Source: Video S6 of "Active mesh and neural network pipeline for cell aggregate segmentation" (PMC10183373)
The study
The authors develop a pipeline, combining a neural network with deformable 3D surface meshes, to segment and track cells in small 3D aggregates. They apply it to six cultured organoids from healthy mouse mammary gland, with membranes labelled by tdTomato and nuclei by the dye SiR-DNA, imaged live by dual-view oblique plane (light-sheet) microscopy.

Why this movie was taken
It displays the segmentation of one organoid (Movie 6). It is a 3D rendering of meshes, not raw fluorescence: solid volumes are nuclei, and wireframes are cell membranes. Nuclear meshes were manually corrected and tracked; membrane meshes were fitted automatically, starting from the nuclei. The paper does not explain the individual mesh colours. Movement of the whole organoid's centroid has been removed, but a separate version of the movie also follows its solid rotation. Single panel; imaging every 11 min for about 24 h (133 frames in this file). No clock or scale bar in the frames supplied; a nucleus is about 8 µm across.

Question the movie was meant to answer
How do the positions, shapes and number of cells and nuclei in this organoid behave over a day of culture?

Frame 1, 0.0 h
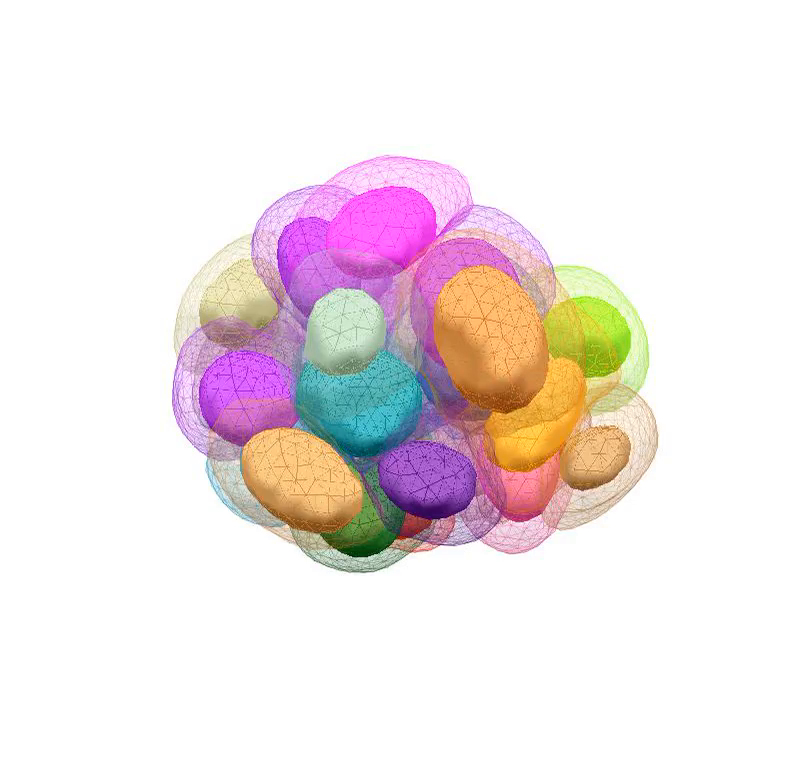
This mammary organoid is a small, compact cluster of epithelial cells, with about 17 or 18 nuclei distinguishable from this side and others probably hidden behind. The tdTomato-based wireframes mark each cell's boundary, and the SiR-DNA-based solids mark its nucleus. In mammary epithelium generally, E-cadherin junctions hold neighbours together while cortical actomyosin pulls on those contacts. Cells can thus slide past one another without the tissue falling apart, and some organoids rotate as a whole by crawling against the surrounding matrix. Division adds cells, while death or extrusion removes them. Following every cell for a day should separate these behaviours: collective rotation, neighbour exchange, nuclear deformation and changes in number.

At the start the cells are tightly packed but bulge outward individually, giving the cluster a lobed outline, as expected where cortical tension rounds the free surface and adhesion flattens the contacts. The nuclei are mostly smooth ovals pointing in varied directions, with no obvious shared axis. They differ clearly in size, perhaps through cell-cycle stage or cell type, though viewing angle contributes. No paired daughter nuclei are certain, since close pairs may simply overlap in depth. No lumen is evident, but this surface view cannot exclude one. Luminal and myoepithelial identities cannot be assigned from these meshes.

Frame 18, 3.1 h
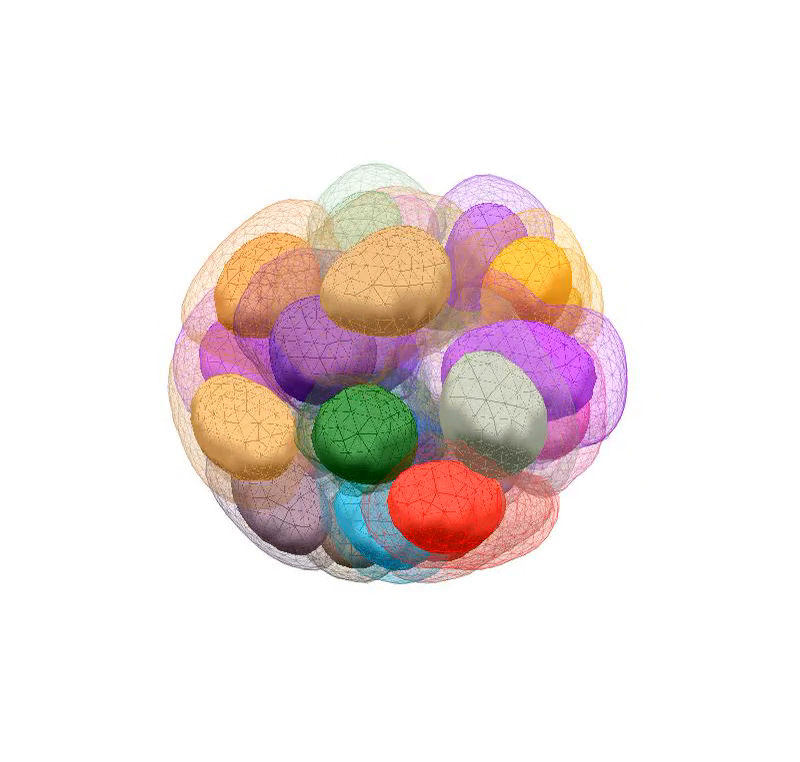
The organoid is turning as a body, with its cells carried round together. The nuclei facing us travel the same way, up and over the near surface. One nucleus from the right edge crosses to the upper middle, roughly 20 µm at about 7 µm/h, while the pale nucleus near the centre slips over the top and nuclei from the underside come into view. The lower-left nucleus moves far less, so it probably lies near the rotation axis. Such order suggests that adhesion keeps the cells coupled while they crawl against the matrix, as in other mammary acini, though passive turning is possible.

The turn is not perfectly rigid: the fast-moving nucleus closes on the one ahead of it, suggesting some sliding between neighbours. The outline also becomes rounder as the right-hand lobes disappear, partly through the changed view and perhaps through compaction. The leading nucleus looks elongated at 0.5 h and rounder by 2 h, possibly reflecting transient squeezing. No division or loss is certain, because turning itself hides and reveals cells.

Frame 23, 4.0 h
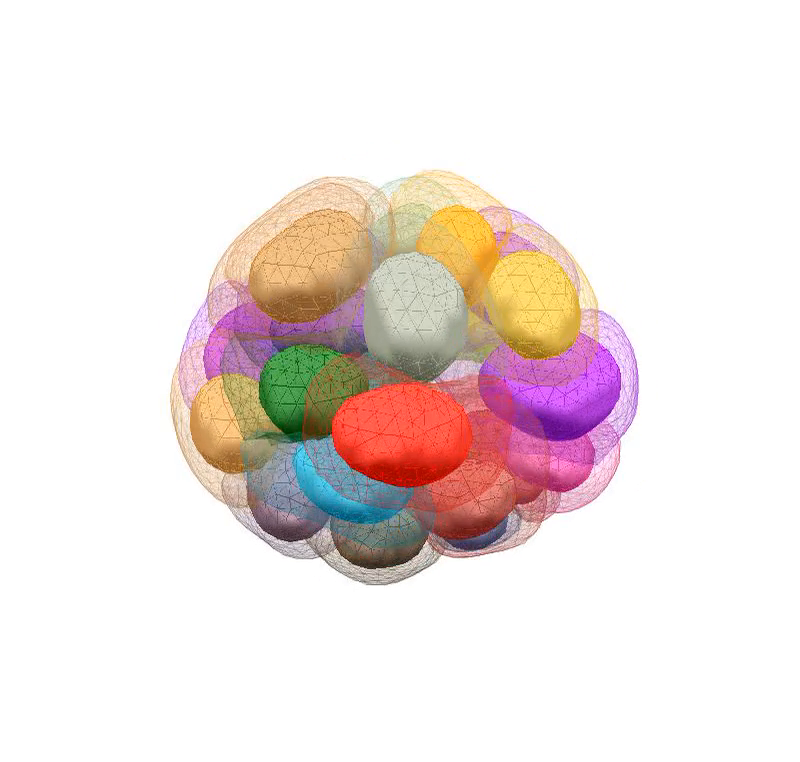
The organoid keeps turning as one coupled body, with no visible reversal. The grey nucleus right of centre travels about 10 µm up and leftward in 0.9 h, most of it by 3.6 h. The red nucleus below it and the green one to its left follow more slowly, yet this trio keeps similar spacing, so these neighbours appear to stay together.

The lower-left nucleus again barely moves, supporting its place near the rotation axis. The pink nucleus at the lower right moves slightly downward, against the near-side flow, as expected if it lies beyond the axis. Coordinated traction on the matrix, transmitted through adhesions, probably drives the turn, though forces are not shown.

The red nucleus broadens to a wide oval, probably because more of it faces us, though flattening is possible. The nuclei newly exposed below and at the upper right are best explained by turning; no division is evident.

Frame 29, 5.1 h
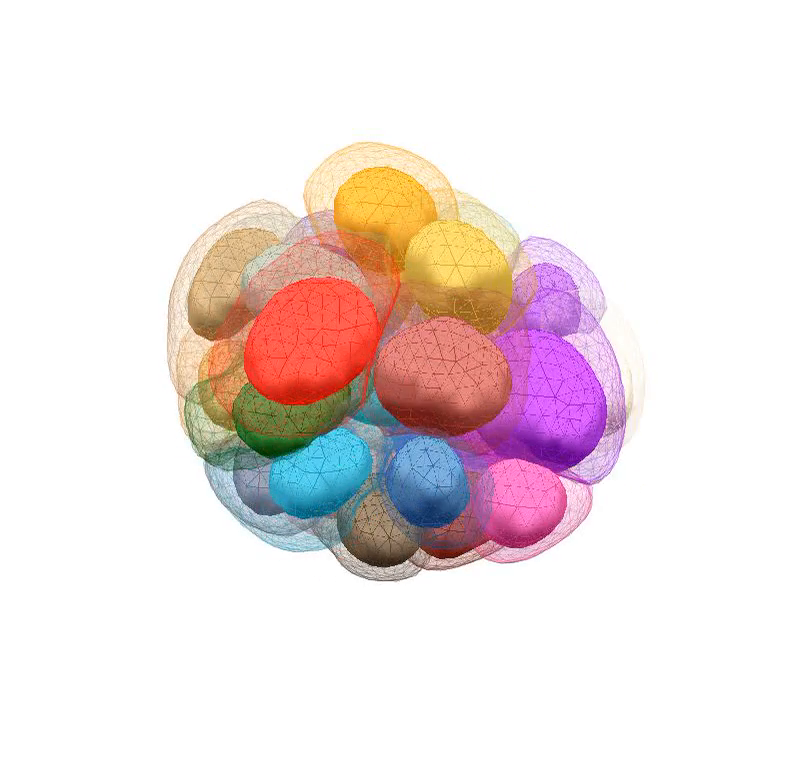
The organoid keeps rotating, but its cells are now also shearing past one another. The large nucleus at the centre of the near face travels about 10 µm up and leftward in 1.1 h, and the nucleus below and to its right climbs a similar distance. The nucleus on the large one's left instead drifts slightly downward, so it ends up below the large one. The large nucleus also closes on the one ahead, and its cell boundary comes to overlie it. The trio I described as staying together is therefore losing its spacing, although differences in depth may exaggerate this.

Neighbours probably slip by remodelling E-cadherin contacts while enough adhesion remains to carry them round together. The upper cell bulges as it reaches the top and the outline is lobed again, which argues against lasting compaction. The climbing nucleus is indented at 4.7 h and smooth by 4.9 h; squeezing or mesh fitting could explain this. Nuclei are still emerging from the underside, with no division evident.

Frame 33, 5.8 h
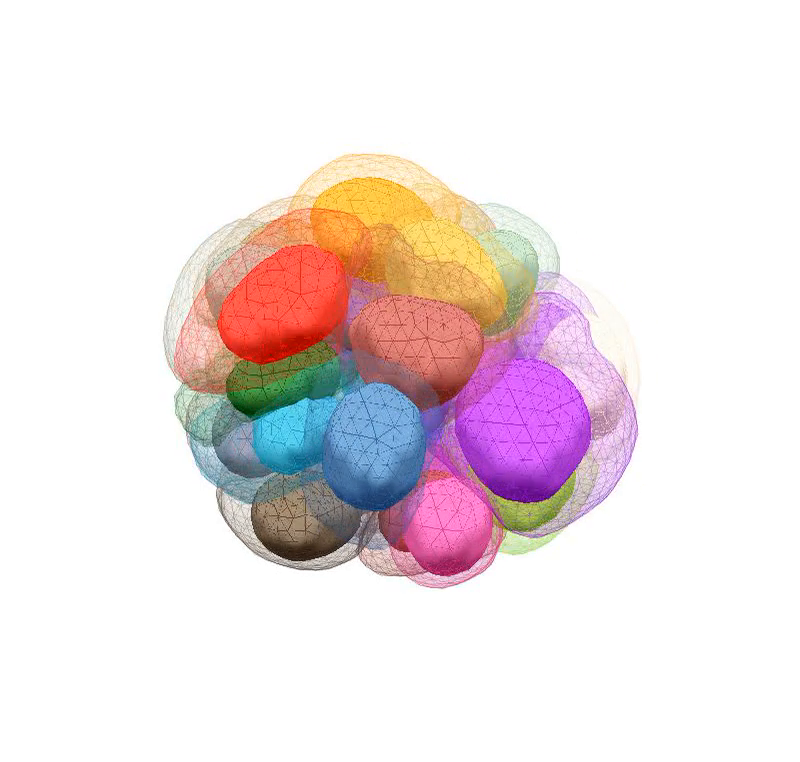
The organoid is still rotating as a coupled body, but its axis appears to have tilted. Cells along the lower face now sweep leftward, the lowest ones by about 6 µm in 0.7 h (roughly 8 µm/h), while the large nucleus on the right descends and those on the left climb. The two uppermost nuclei shift little, so the slow pole, earlier near the lower left, now lies toward the top. One cell emerges at the lower right from 5.5 h as another passes out of sight at the upper left, as rotation predicts. Uneven traction on the matrix, or cells rearranging against it, could reorient the turn, though neither is visible.

Most of this motion fits one rigid rotation, so some of the spacing change I called shear may be projection. Still, the lower central nucleus closes on the one above it, while one near the top lengthens from nearly round into an oval, either compressed by neighbours or seen from a new side. No division or loss is evident.

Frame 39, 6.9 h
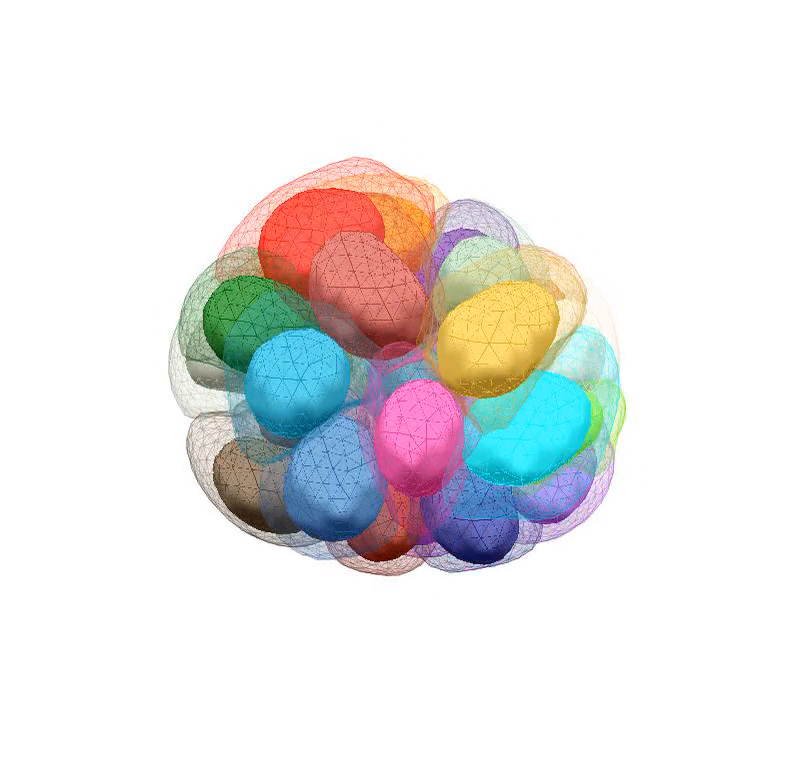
The organoid keeps turning, now roughly clockwise about an axis pointing toward us: left-side cells climb, the red nucleus crosses the top, the yellow one descends on the right and the brown one moves leftward. Against that flow, the pink-nucleus cell rises about 6 µm, fastest after 6.5 h, while its neighbour with the blue nucleus sinks. The pink cell's boundary extends toward the salmon-nucleus cell, and the gap between salmon and blue widens. Rigid clockwise rotation would not reverse that pair, so this is the best evidence yet for neighbour exchange, probably by remodelling cell contacts. The blue and pink nuclei narrow as they pass, consistent with squeezing.

One cell probably divides between 5.8 and 6.0 h. Its large purple nucleus is round and about 11 µm across at 5.8 h. Eleven minutes later a round cyan nucleus of about 7 µm, with less than half the projected area, lies off-centre in much the same cell outline, and a second, partly covered nucleus is exposed across the vacated space. The cyan nucleus gains roughly a quarter in area by 6.4 h, as expected of a daughter re-expanding after mitosis. The second nucleus could instead be a deeper neighbour newly uncovered, so its identity as the sister, and the division itself, remain unproven.

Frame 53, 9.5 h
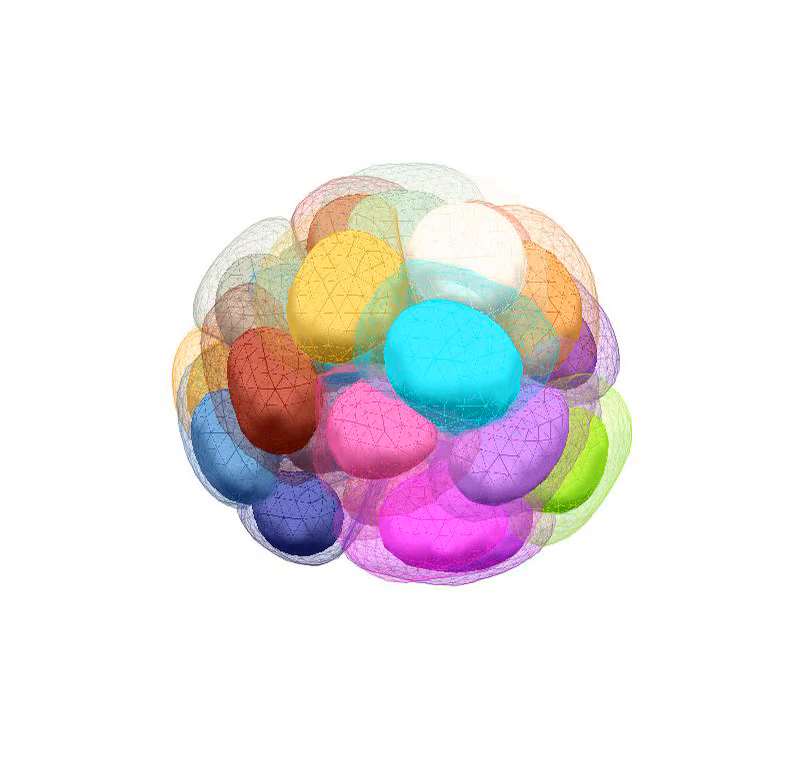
The organoid keeps rotating, but its axis has tilted toward the vertical. Cells now cross both the upper and lower near face leftward, by roughly 12 µm in 2.6 h, about 5 µm/h, many also climbing slightly. Cells pass out of sight on the left while a large round nucleus appears at the upper right and another below. The sense of the turn is unchanged, so the tilt probably reflects shifting traction rather than a restart, though no force is shown.

The cell that exchanged neighbours earlier lags behind this flow. After 8.5 h its nucleus shifts slightly back to the right and tapers into a teardrop, while a neighbour from the lower edge climbs past on its left and neighbouring cells partly overlap it. It is probably being squeezed and displaced inward as contacts remodel, although greater depth would also slow its apparent motion.

The nucleus I took for a new daughter is now among the largest, with a projected area about 60% greater than when it appeared. That fits growth after division, although turning toward us adds to it and its sister cannot be followed. Other disappearances fit rotation rather than death.

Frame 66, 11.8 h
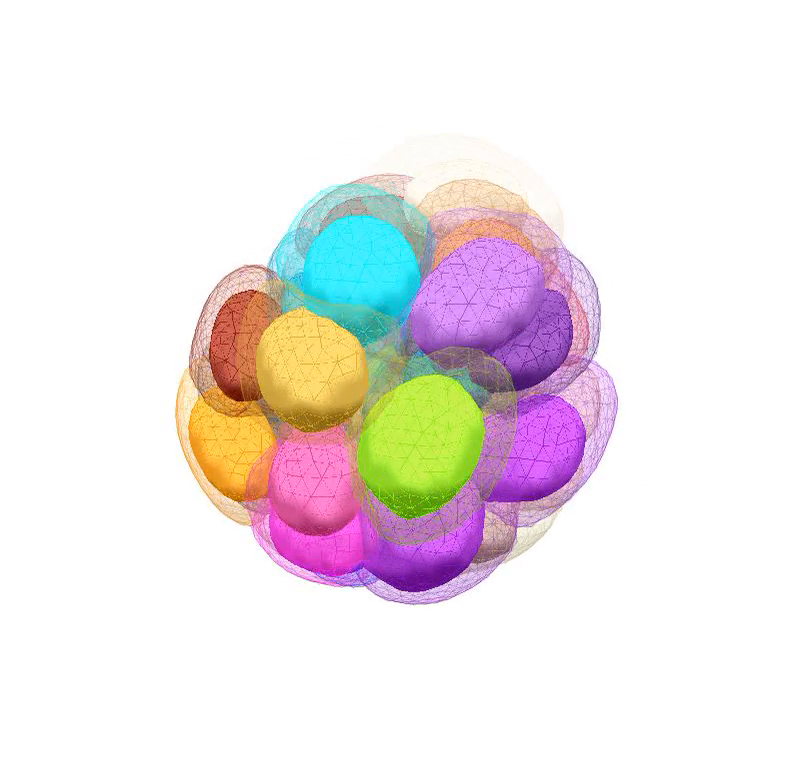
The organoid's near-face cells are now rearranging while it turns, giving the clearest neighbour exchange so far. The cyan- and lavender-nucleus cells move up as the pink and magenta ones move down, and the green and yellow ones close in between them. Cyan and pink nuclei separate from about 6 to 15 µm, while green and yellow approach from about 20 to 9 µm. Rigid rotation alone could not easily bring that last pair together, since both end up facing us, although depth is unknown.

The green cell enters fastest after 10.5 h. Its nucleus is elongated at 11.1 h and rounder by 11.8 h, consistent with squeezing through a narrow space. Probably old E-cadherin contacts shrink under actomyosin tension while new ones form. At 11.1 h the separating nuclei expose deeper ones, so no lumen is evident there.

The pink nucleus, indented at 9.8 h, is round by 10.2 h and fully exposed, weakening my suggestion of inward displacement. No division is evident.

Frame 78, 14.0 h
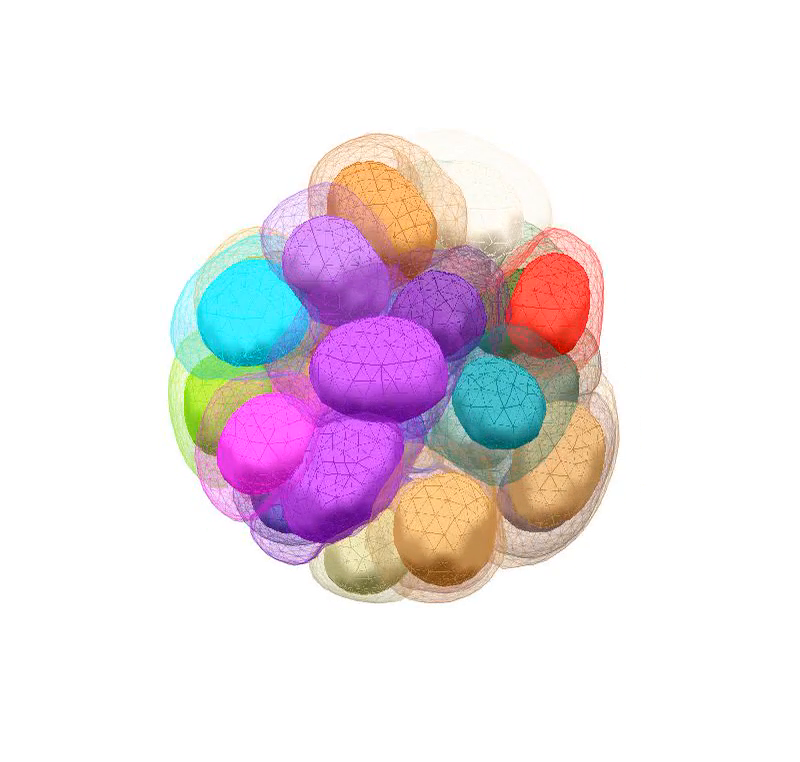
The organoid keeps turning about a roughly vertical axis while its cells continue to exchange neighbours. The green-nucleus cell travels about 14 µm leftward in 2.2 h, close to the earlier pace, and the violet-nucleus cell follows, turning upward after 12.9 h into the centre of the near face. The cyan cell moves down and left over the yellow one, hiding its nucleus by 13.6 h, while the magenta cell climbs. Cyan and magenta nuclei thus converge from about 20 to 10 µm apart, hard to explain by rigid turning if both lie near the surface. Shrinking and regrowing E-cadherin contacts probably allow this.

The teal nucleus hardly follows the flow. Hidden deep at first, it is uncovered as the violet cell sweeps past and rounds up by 14.0 h. It probably began nearer the core, where rotation moves cells less, and may be intercalating outward, though exposure alone could explain it. The violet nucleus widens, through stretching or a changed view. No division or death is evident.

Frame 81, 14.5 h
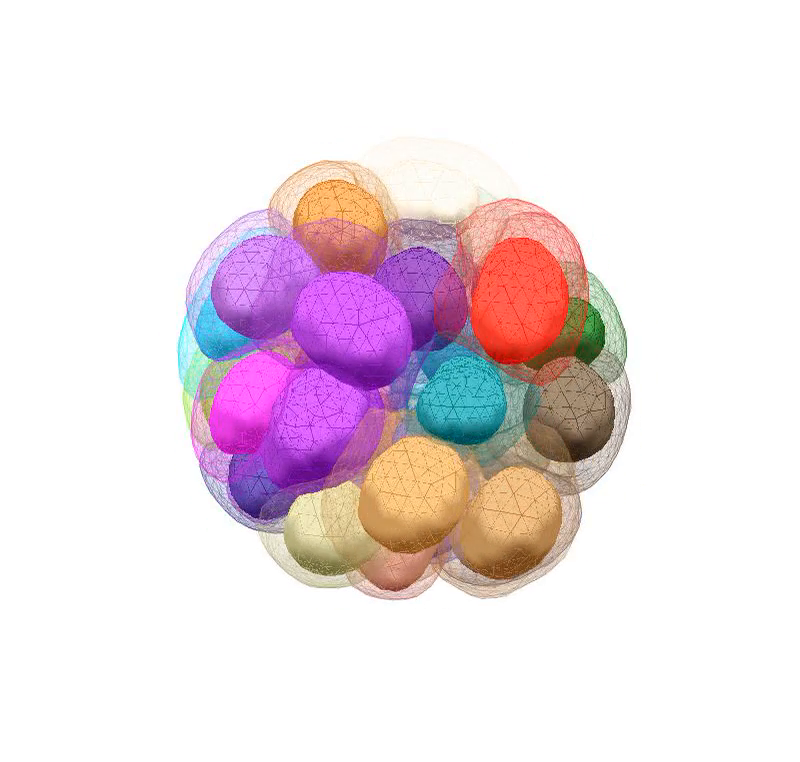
The organoid keeps turning leftward, but its cells now follow diverging paths. The broad nucleus central to the near face and the one below it both climb about 3–4 µm without changing orientation as a pair. By contrast, of the two neighbours on the lower right, one climbs while the other descends about 4 µm, so they swing clockwise and end up closer together. Rigid rotation alone does not easily explain both pairs, supporting continued slippage at remodelling contacts, although depth could exaggerate it.

The cell I suspected of intercalating outward stays exposed and now moves left with the flow, at about 5 µm/h, as expected if it has joined the surface layer. Its nucleus appears lobed only at 14.4 h, probably a mesh-fitting error. The broad central nucleus progressively rounds, so any earlier stretching was temporary, though a changed view would look similar. Newly exposed nuclei at the right and underside fit rotation; no division is evident.

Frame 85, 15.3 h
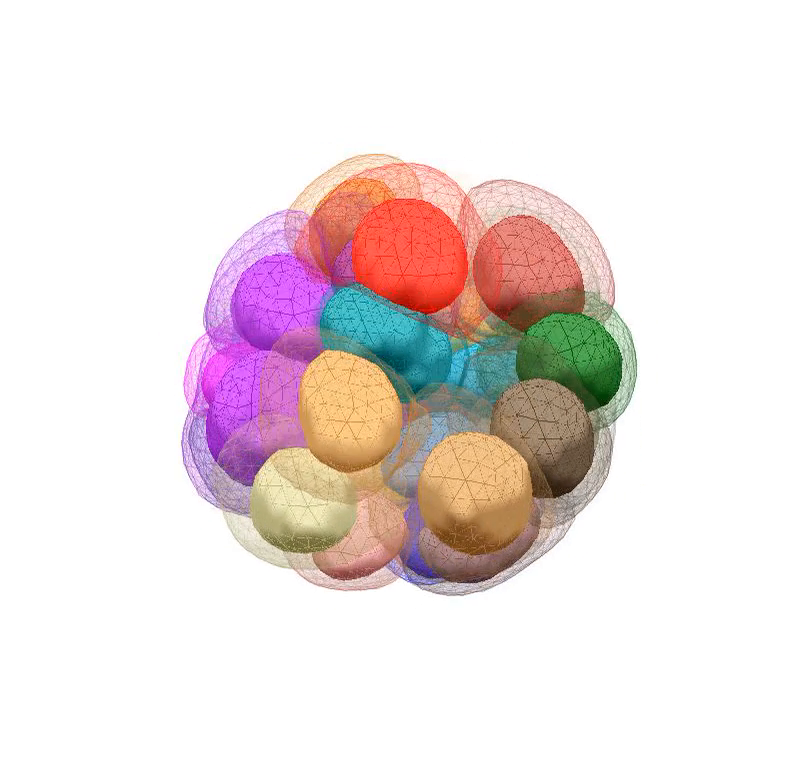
The organoid's cells are still being carried leftward, and faster: the red-nucleus cell crosses the upper near face by about 9 µm in roughly 45 min, around twice the earlier pace. The cell I suspected of intercalating outward (teal nucleus) is now caught between converging neighbours. The red nucleus and the left of the two orange ones approach from about 18 to 13 µm apart, and the teal nucleus between them goes from round at 14.7 h to flat-topped under the red one at 14.9 h. By 15.1–15.3 h it is about 13 µm long, nearly twice its earlier length, with a waist between two lobes and little change in projected area. It lengthens roughly across the direction of convergence, as expected for a pliable nucleus being squeezed. The two lobes could equally mean one mesh spanning two daughters, or this nucleus and a deeper neighbour; no separate sister is visible.

Meanwhile the two orange-nucleus cells separate from about 8 to 12 µm, exposing deeper cells between them. Contacts are therefore probably remodelling, although the turn contributes.

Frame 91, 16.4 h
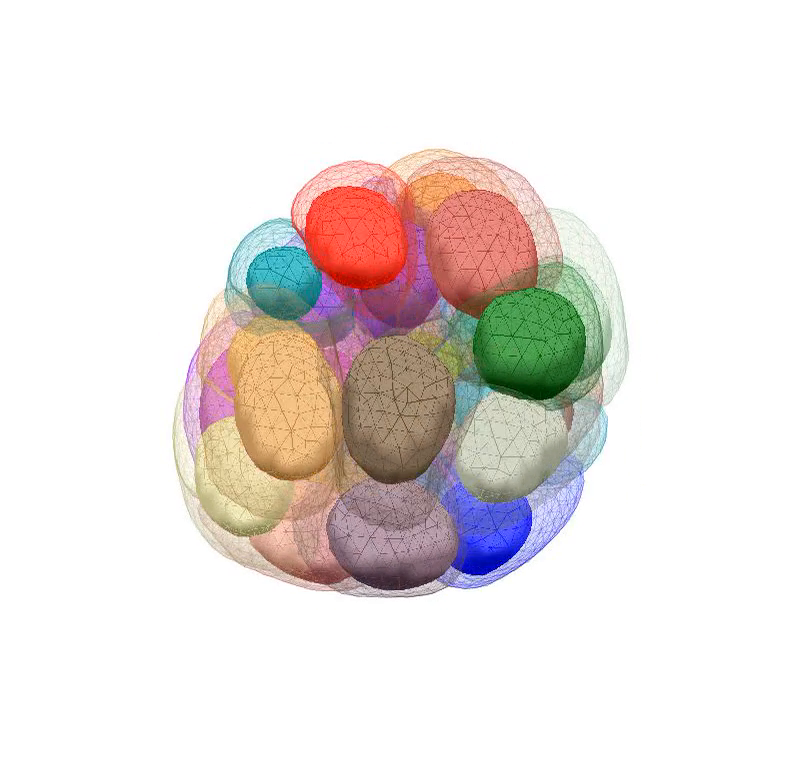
The organoid keeps turning leftward, but its cells now travel at very different speeds. The right-hand orange-nucleus cell crosses the near face by about 16 µm in 1.1 h and overlies the other orange nucleus from 16.0 h, reversing their earlier separation. The brown cell follows by about 11 µm, while the red and green cells move only 3–4 µm. Slow travel near the upper pole fits rotation, but brown pulls away from its neighbour green, from about 6 to 11 µm, so contacts are probably slipping too. The fast pair's nuclei lengthen across their direction of travel, consistent with squeezing or a changed view.

The teal nucleus stays long and waisted until 15.5 h, varies in shape, then appears small and round from 16.0 h. Its cell has reached the left edge, so an end-on view is plausible, but the drop within 11 minutes also keeps division or a mesh correction possible; no sister is certain. Deeper nuclei in the opening gap again show no lumen there.

